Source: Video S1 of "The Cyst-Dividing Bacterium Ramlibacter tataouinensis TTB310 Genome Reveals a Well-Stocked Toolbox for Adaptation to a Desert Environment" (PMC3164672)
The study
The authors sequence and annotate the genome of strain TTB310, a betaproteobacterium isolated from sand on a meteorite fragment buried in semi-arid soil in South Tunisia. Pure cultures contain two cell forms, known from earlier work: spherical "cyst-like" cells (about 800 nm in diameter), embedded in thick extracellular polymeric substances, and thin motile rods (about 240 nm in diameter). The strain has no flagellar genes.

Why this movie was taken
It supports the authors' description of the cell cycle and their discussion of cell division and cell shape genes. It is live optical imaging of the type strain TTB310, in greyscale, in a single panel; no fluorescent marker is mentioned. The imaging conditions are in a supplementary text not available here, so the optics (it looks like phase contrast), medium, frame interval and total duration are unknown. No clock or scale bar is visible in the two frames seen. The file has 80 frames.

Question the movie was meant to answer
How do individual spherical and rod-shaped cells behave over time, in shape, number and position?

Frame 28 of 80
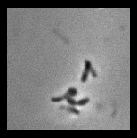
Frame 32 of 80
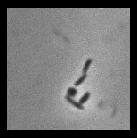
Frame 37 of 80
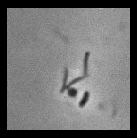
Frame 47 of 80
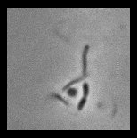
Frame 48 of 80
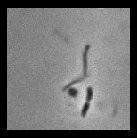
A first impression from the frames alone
A sessile stout cell repeatedly yields one broad sister that stays and one slimmer sister that leaves or loosens, like a stem-type asymmetric division. Three divisions in one line share a pattern. At 28-34 the middle cell splits into a stout outer rod that stays and a thinner inner rod that is gone from its place by 34. At 48-50 the daughter that looks slimmer vanishes and the broader one stays. At 70-80 one daughter becomes dark and nearly round, while the other stays a slim, paler oval that swings and moves off. The notes treated the last two as separate examples; the first makes it a possible rule. In stalked bacteria such as Caulobacter, division yields a sessile and a motile sister. A similar bias here would let one settled cell keep its place while seeding dispersers. Three divisions in one line is a small sample, and the third slim sister has not left by the end.

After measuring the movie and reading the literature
Settled bacterium's sisters differ, but no fixed rule
In one filmed family of a desert bacterium, the sister that kept its place looked broader once the cells had separated in three of three divisions, but the thinner sister clearly left in only two, and only one division showed that bias beforehand, so a built-in unequal division is not shown.

Ramlibacter tataouinensis alternates between round, desiccation-resistant cysts and thin gliding rods. The first reader proposed that one settled, stout cell divides three times like a stem cell, keeping a broad sister and shedding a slim one. Real three-dimensional width, pole age and cell content cannot be tested in this single greyscale movie, and there is no second movie.

Part of the description holds. In three of three divisions the cell that keeps its place is the broader one once separate. The slim sister leaves in two of three, one of uncertain lineage; the third swings and drifts but is present at the end.

The stem rule does not hold. Before separation, only one of three divisions has the predicted bias. In the first, the two rods start indistinguishable within measurement noise. In the second, the half that becomes the stayer is the thinner one in all ten frames from 38 to 47 and carries 39-47% of the contrast; the stout lower half, whose end stays fixed, is the one that departs. Width and darkness swap ends between frames 47 and 48. An end-over-end turn would rescue the rule; the intensity profile favours no turn (0.79 against 0.57) but does not exclude it. At frame 49 the sisters have nearly equal contrast at three thresholds but different shapes.

The third division goes the other way: the future stayer is wider in seven of seven frames before separation and holds 54-57% of contrast. This speaks against my own reading that differences arise only afterwards. The stayer then becomes nearly round. The other sister pales in one frame step, so its late slimness may partly be tilt, focus or loss of content.

Nor does every stayer thicken: two of three do, and only the last approaches a sphere. Elsewhere in the field, two of two measured divisions leave both sisters in place for several frames, and one of these pairs shows a brief width difference of its own.

My best account, at 0.45, is that sisters diverge mainly after division along the rod/cyst switch the authors describe, with tilt as the chief rival. Cyst reversion and gliding are inferred. The paper describes the forms and divisions, and Figure 1 draws matching sisters. The nearest work in this strain reports emissary rods leaving cyst colonies, without tracking sisters. Sessile/motile pairs are known in Caulobacter and Pseudomonas; Myxococcus makes symmetric daughters. What remains new is a hint from one cell line.

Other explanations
(a) Built-in stem-type asymmetry, about 0.15. For: broader separated sister holds the place 3/3; pre-separation bias in division 3. Against: that bias is absent in division 1 and opposite in division 2; the end that stayed fixed during growth at 34-47 is on the sister that left, unless the cell turned end-over-end at 47-48. I tested this: the axial profile at 48 matches 47 better unreversed (r 0.79) than reversed (0.57), which favours no turn, but unreversed matches in earlier frames were 0.89-0.99, so a turn is not excluded.

(b) Tilt or focus as main cause, about 0.25. For: ends swap width and darkness in one step at 47-48; slim sister pales in one step at 73-74. Against: over 67-73 the stayer widens 5.2->6.6 while the sister's peak contrast stays 91-95.

(c) Chance, selection and lineage error as the whole account, about 0.1. For: the line was chosen because a member persisted, so a stayer is guaranteed; with even odds, two completed events agree with probability 1/4. Against: large late shape difference in division 3.

(d) Damage or lysis of the slim sister at 74: that cell only; it still swings and drifts, so not favoured.

The rest, about 0.05, is other causes.

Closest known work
Nearest: PMC6848086 (passages opened), same strain. Same: a few rods ('emissaries') leave cyst colonies and found new ones. Differs: colony level, no sister tracking. Left as new: only a hint, in one line, that sisters of one division can differ in shape and retention.
PMC3164672 (passages opened): same movie and rod/cyst cycle; no unequal sisters described.
PMC9568603 (passages opened): Caulobacter stalked cells keep generating motile swarmers. Same: sessile/motile pairs. Differs: fixed polarity, holdfast and flagellum.
PMC9075953 (passages opened): P. aeruginosa; cites Christen 2010 and Laventie 2019 (neither opened) for high-c-di-GMP daughters staying and low ones moving away; its own divisions are mixed. Differs: species, reporter, many events.
PMC11255338 (passages opened): Myxococcus, no flagella, T4P and gliding; makes symmetric daughters, a caution against assuming asymmetry.
PMC7117780 (abstract passage only): R. centenum cysts release a pair of motile cells.

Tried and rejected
Global drift or focus: rejected for 34-67 by the round cell; about 2 px shift from 68. Registration on upper debris failed when rods crossed it and was not used. Threshold dependence: contrast repeated at 30, 45, 60; ranks held at 49 and 67-73; invalid values are the merged pair at 48 (thr 30) and the pale sister at 74-80 (thr 60, wrong object). Fixed-aperture contrast of stayer 2 (5165 at 50 to 6248 at 56, positive part) supports a modest rise; the round-cell value also varied (4259-5537), so I do not claim mass gain, and the large threshold-based rise at 49-52 (3533->5029) may be partly optical. End-over-end turn at 47-48: tested, disfavoured, not excluded. Frame 67 in the joined-cell series measured one sister only and was ignored. Counter-pair at 32-34: its lower sister is briefly wider by 0.45-0.55 px, so a transient difference of this size is not special to the stout line. Searches 18 and 22 returned mostly off-topic papers.

